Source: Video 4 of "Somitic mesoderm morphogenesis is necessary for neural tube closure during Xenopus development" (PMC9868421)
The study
The authors use live Xenopus laevis embryos and targeted morpholino injections to ask how the neural plate and the somitic mesoderm beneath it influence each other during neurulation. Wee2, a cell cycle regulator specific to the somitic mesoderm, is knocked down to disrupt convergent extension of that tissue.

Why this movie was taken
To follow the apical surfaces of neuroepithelial cells live in a neurula embryo whose somitic mesoderm received Wee2 morpholino on one side only, the other side serving as control. According to the text the embryo expresses Utrophin-GFP, an F-actin marker; it appears in inverted grey, so darker presumably means more signal. Single panel, confocal. The stated interval is 30 s; no clock or scale bar is visible. The caption calls both the control and the morphant side "left", so which side is which is unsure.

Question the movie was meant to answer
How do the apical areas of neuroepithelial cells behave over time on the two sides of the neural plate?

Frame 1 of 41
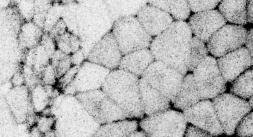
The neural plate here is an epithelial sheet seen at its apical surface, where each cell's outline is an actin belt tied to its neighbours through adherens junctions. In vertebrate neurulation, myosin pulls on junctional and medial apical actin, shrinking apical areas in pulses that are partly retained. Together with cell intercalation, this bends and narrows the plate. The somitic mesoderm beneath, out of view, normally converges and extends too. Knocking down Wee2 there on one side tests whether the overlying neural cells, not themselves the intended target, need that movement to constrict properly.

At the start the sheet is intact but uneven. Utrophin-GFP marks F-actin along the borders, thickest where three or more cells meet, as expected where tension or junction remodelling concentrates, though actin level alone does not measure force. Most cells are broad polygons with little dense apical actin. Beside them lies a cluster of much smaller, angular cells with crowded, actin-rich borders, probably already constricted, though recent division or a different cell type could also make them small. Very large, faint cells flank this cluster; they may be less constricted, or simply carry less reporter. Neither the midline nor the morphant side can be assigned from this frame, and one image cannot show whether any apex is shrinking.

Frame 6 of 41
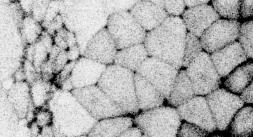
Over about 2.5 minutes the broad neuroepithelial cells shift as a connected sheet toward the small-cell cluster, which moves less sideways, so the tissue shortens by about 2%. Much of the narrowing falls inside the cluster: its far edge holds or edges toward the sheet while its near edge retreats from the sheet, taking off about a tenth of its width. Neighbours stay in contact and the broad apices keep nearly the same size. Constriction within the cluster, drawing the sheet after it, is therefore more likely than strong constriction of each broad cell. A shift along the cluster shared by all cells is probably embryo drift.

Actin organisation changes locally. One small cell at the end of the cluster keeps a dense Utrophin-GFP ring while its pale centre loses about a quarter of its area, mostly late in the interval, consistent with contraction beginning there. Between two broad cells a faint border becomes a clear line; this may be junctional actin building up or the apical surface coming into focus, and a division is not established. The morphant side still cannot be assigned.

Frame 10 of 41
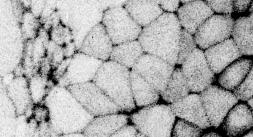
The neuroepithelium keeps moving toward the small-cell cluster as one connected sheet. Because the cluster still moves less than the broad cells, the tissue between it and the actin-rich cells at the far side shortens by about 2% in two minutes, and the cluster itself narrows a little more. The broad apices keep nearly the same area and neighbours, so little of this comes from obvious constriction or intercalation there; small changes spread over many cells, or tilting of the sheet, could account for it.

The ringed small cell at the end of the cluster keeps tightening: its pale centre loses almost half of its remaining area and fills with Utrophin-GFP signal. Continued loss beyond the previous interval, without re-opening, strengthens the case for retained apical constriction, probably driven by actomyosin. By contrast, an elongated, heavily ringed cell on the far side thins its actin along one border without shrinking. Dense junctional actin is therefore not enough to predict constriction; that border may be remodelling or relaxing, though a focus change could contribute.

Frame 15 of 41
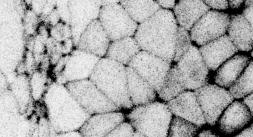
The ringed small cell at the end of the cluster goes furthest in constricting: its pale centre halves within the first 30 s, then closes gradually over the whole 2.5 minutes, and its Utrophin-GFP ring gives way to a compact, speckled actin patch. This fits a retained apical constriction, though the cell may also be sinking below the imaged plane. The near edge of the cluster has almost stopped while the sheet keeps coming, so the span to the far-side cells shortens by a further 2-3% and the cells in between are brought closer. The broad neuroepithelial cells keep their neighbours and nearly the same apical areas.

Among the far-side cells, actin thickens early at the vertex at one end of the elongated ringed cell and stays dense, suggesting local junction reinforcement or a focus shift. The border noted earlier as thinning is distinct again, so that loss looks reversible. Nearby, a border between two cells fades as a faint medial actin patch appears in the larger one over the last minute. The patch could be the start of a medial pulse, but no shrinkage accompanies it yet, and the fading does not establish loss of the junction.

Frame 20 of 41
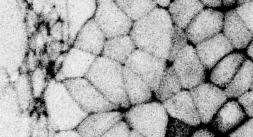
The sheet keeps shortening, and the small-cell cluster is being closed from both sides. Over 2.5 minutes the broad neuroepithelial cells advance together with little change in area, the near edge of the cluster barely moves, and its far edge moves toward the sheet, so the cluster narrows by nearly another tenth. Opposite movement of the two flanks cannot be simple embryo drift and points to contraction or infolding centred in the cluster. The already closed ringed cell stays a compact actin patch, and the nearest small cells are squeezed into narrower profiles. Late in the interval, Utrophin-GFP sharpens into a continuous line between the large pale cell and its broad neighbours, perhaps as F-actin reinforces a loaded junction, though refocusing could contribute.

On the far side, a partly visible cell progressively fills with apical F-actin, consistent with medial actomyosin assembly; its area change cannot be measured. The round, heavily ringed cell near it thickens its cortex inward and its pale centre shrinks by about a tenth, suggesting modest constriction. The faded border noted earlier is visible again, and the accompanying medial patch becomes more diffuse without clear shrinkage, so neither junction loss nor a productive pulse is supported.

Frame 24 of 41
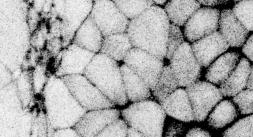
The neuroepithelium keeps shortening, by 2-3% in two minutes between the far-side cells and the near edge of the small-cell cluster, while the cluster's far edge keeps moving in. The first clear apical loss among the broad cells appears here: the cell whose corner touches the cluster, next to the pale cell, loses about a tenth of its area, while its mid-sheet neighbours change by only a few per cent. No neighbour exchange accompanies it, so the cell is either constricting or being squeezed as the cluster draws in.

At a mid-sheet vertex where four broad cells meet, F-actin builds from a faint point into a dense spot, almost entirely within the second minute. Diffuse medial Utrophin-GFP also rises in one of these four cells but not in the others measured. In Drosophila, tricellular junctions carry increased force and F-actin there responds to contractility (PMC11888364), so the spot may be reinforcement of a loaded corner. A vertex farther along loses much of its Utrophin-GFP by the end, suggesting turnover rather than uniform strengthening, although tilt or focus could contribute.

The round ringed cell reverses its modest constriction: its thick inner actin rim recedes and its pale centre widens again, so that episode looks like an unratcheted cortical pulse or a focus change. The partly visible actin-filled cell darkens further, then partly clears, as a transient medial network would.

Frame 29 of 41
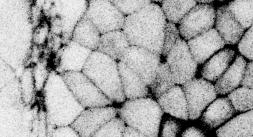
The neuroepithelium keeps closing on the small-cell cluster at a steady rate, again shortening the span from far-side cells by about 3%. The broad cells seem to pause for the first minute, but the cluster is displaced the other way in those frames, so the gap keeps closing and the pause is whole-field drift, not a stall in the tissue. The broad cell touching the cluster loses about another tenth of its area, whereas mid-sheet cells stay nearly constant and no neighbours are exchanged. Apical loss is thus concentrated beside the cluster.

The F-actin spot at the mid-sheet four-cell vertex lasts into the second minute, then shrinks to a small point, so that reinforcement was transient, while the dense vertex next along keeps its actin. Local turnover would explain this better than a uniform focus change. Medial Utrophin-GFP keeps building in one mid-sheet cell bordering the spot, without clear shrinkage.

On the far side, the partly visible actin-filled cell clears to a pale centre with a dense rim, supporting disassembly of a transient medial network. The elongated ringed cell thickens its actin inward and its pale centre contracts, though its outline shrinks only slightly. The round ringed cell broadens while its rim thins on one side, consistent with further cortical relaxation or stretching rather than ratcheted constriction.

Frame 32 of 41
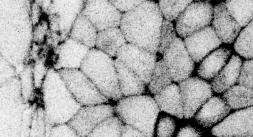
The neuroepithelium continues its slow advance toward the small-cell cluster, with the far-side cells moving most and the cluster least. The span between them shortens by roughly another 2% in 1.5 minutes, and the cluster itself is becoming a narrow actin-dense band. Broad apices keep their neighbours and change little in area; the one touching the cluster neither shrinks further nor recovers. Distributed deformation or tilt therefore fits this interval better than active constriction of individual cells.

Apical F-actin keeps remodelling within this stable layout. One mid-sheet cell holds a strong diffuse medial Utrophin-GFP signal that its measured neighbours lack, yet it hardly changes area, consistent with a medial pulse that is not converted into constriction. At a nearby vertex, diffuse signal spreading into an adjoining apex withdraws to a compact junctional spot within the first minute, consistent with medial actin disassembling. The next dense vertex persists but shows a tiny pale centre at the end. That could be local actin clearance or a very small apical surface; one frame cannot distinguish these. The elongated ringed cell keeps its dense rim without clear constriction.

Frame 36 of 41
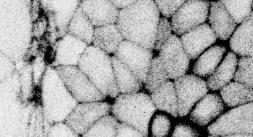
The neuroepithelium continues its slow advance, with far-side cells moving further than the cluster edge; the span between them shortens by about 2% in two minutes. Broad apices keep their neighbours and show no further constriction, and the one touching the cluster holds its smaller area, so its earlier loss is retained for now.

At the mid-sheet four-cell vertex, whose actin spot had faded, F-actin builds up a second time over the first minute and a half. Repeated assembly and loss at one corner suggests pulsed reinforcement rather than a fixed structure. Meanwhile the medial Utrophin-GFP in one of its cells declines without clear shrinkage. The tiny pale centre at the dense vertex next along closes within the first minute, leaving a compact F-actin spot, which makes brief local actin clearance or a focus fluctuation more likely than a newly emerging apex. Below that vertex, the border between two broad cells becomes readable at one minute and then blurs again. The junction probably persists, and its faintness is not evidence of fusion or rearrangement.

The elongated ringed cell loses the diffuse Utrophin-GFP inside one end while its dense rim persists and its pale centre lengthens. Inward cortical actin has probably dispersed without productive constriction, though tilt could contribute. Its slender neighbour's medial signal only fluctuates, so no sustained pulse can be claimed there.

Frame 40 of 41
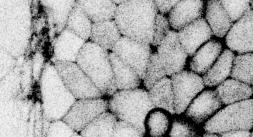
The neuroepithelium keeps creeping toward the small-cell cluster with its neighbour relations intact. Far-side cells move slightly more than the cluster edge, so the span shortens by only 1-2% in two minutes. The sheet and the cluster also shift together along the cluster's length, which probably reflects embryo drift or elongation of the whole region rather than sliding of one tissue past the other. Broad apices show no clear new constriction.

Junctional actin is redistributed within single cells. In the round ringed cell, now squarish, below the elongated ringed pair, Utrophin-GFP builds into a denser, continuous line on the border facing the broad cells, while the shorter border at one end, facing its small neighbour, turns diffuse. The border opposite the dense line stays strong. Actin is probably being assembled at one junction and spread or lost at another, though tilt could sharpen one side and blur the other. Diffuse signal also returns inside one end of the elongated ringed cell without its pale centre clearly shrinking, so the earlier dispersal was reversible. The mid-sheet four-cell vertex weakens while the next stays strong, again favouring local turnover over a uniform focus change.

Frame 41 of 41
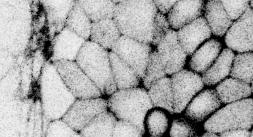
The neuroepithelium barely changes in this last 30 s. No apex clearly shrinks and no cells exchange neighbours, and any shift toward the cluster is too small to separate from drift. The squarish ringed cell keeps its dense F-actin line facing the broad cells, while the short border toward its small neighbour stays diffuse. That asymmetry therefore lasts into a second frame, though tilt remains possible. The diffuse signal inside the elongated ringed cell thins again, so its return looks like short-lived cortical fluctuation.

Over the roughly 20 minutes, the small-cell cluster narrowed to less than half its starting width while the sheet was drawn steadily toward it, and actin turned over at vertices, borders and medial patches. Retained apical loss occurred in the cluster, most clearly in its ringed cell, and in a broad cell touching it, which lost about a fifth of its area. Mid-sheet cells stayed nearly constant. Because the morphant side is not marked here, this contrast cannot be attributed to Wee2 loss in the mesoderm; that needs area measurements on both known sides.

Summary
In this unmarked region of the neural plate, epithelial cells share a junctional F-actin network, so contraction or resistance in one group is felt by its neighbours. Over 20 minutes the cluster of small, actin-rich cells narrowed to less than half its starting width, with tissue on both flanks moving toward it. That opposed movement cannot be embryo drift. One ringed cell shows the process directly: its pale apex closed over about 7 minutes and did not reopen. By 17.5-20 minutes the cluster's apices had merged into a dense Utrophin-GFP band. Apical constriction and folding out of the focal plane probably both contribute.

The broad cells followed as a connected sheet, keeping their visible neighbours. The span from cluster edge to far-side cells shortened steadily by about 18%. A broad cell touching the cluster lost about a fifth of its area, mainly between 9.5 and 14 minutes, and kept that loss. The mid-sheet block narrowed slightly across and lengthened along the cluster with almost no change in area. Actin meanwhile turned over at vertices and in medial patches, often without retained area loss.

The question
Partly. Apical behaviour depends on position. Small cluster cells lose their visible apex (frames 1, 15, 24, 41), and an adjoining broad cell shrinks (frames 20-29). One large pale cell lengthens along the cluster. Mid-sheet apices stay nearly constant even when medial actin rises (frames 21-34), and the round ringed far-side cell shrinks and then re-expands (frames 15-41).

The contrast matches what the study's captions report: constriction over normal mesoderm, and actin pulses without area loss over Wee2-morphant mesoderm. The cluster is therefore probably on the control side and the broad cells on the morphant side, but nothing in the image marks this. Cell type, distance from a fold or reporter level could also differ. Segmented areas on both known sides, corrected for tilt, are needed.

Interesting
First, beside the collapsing cluster one cell shrinks and another elongates along it. In Xenopus neural plate, models suggest that constricting cells can stretch their neighbours (PMC10733383). Here the cluster may pull on them, or the advancing sheet may compress it (shape changes fairly sure, cause unsure). Laser cuts on either side, with recoil measured, would separate these; z-stacks would reveal folding.

Second, some mid-sheet vertices stay actin-dense through most of the movie, while a four-cell corner gains a spot at about 11 minutes, loses it and rebuilds it near 17 minutes. These could be pulsed reinforcement of loaded corners, or tiny apices entering or leaving the surface (observation fairly sure, meaning unsure). Imaging membrane, vinculin and a tricellular marker in depth would tell.

Third, a far-side cell fills with actin by about 11 minutes, clears, and is a small, rounded, thick-ringed cell by 17.5-20 minutes. It could be an unratcheted contraction or mitotic rounding (low confidence). Histone and myosin reporters would distinguish them.

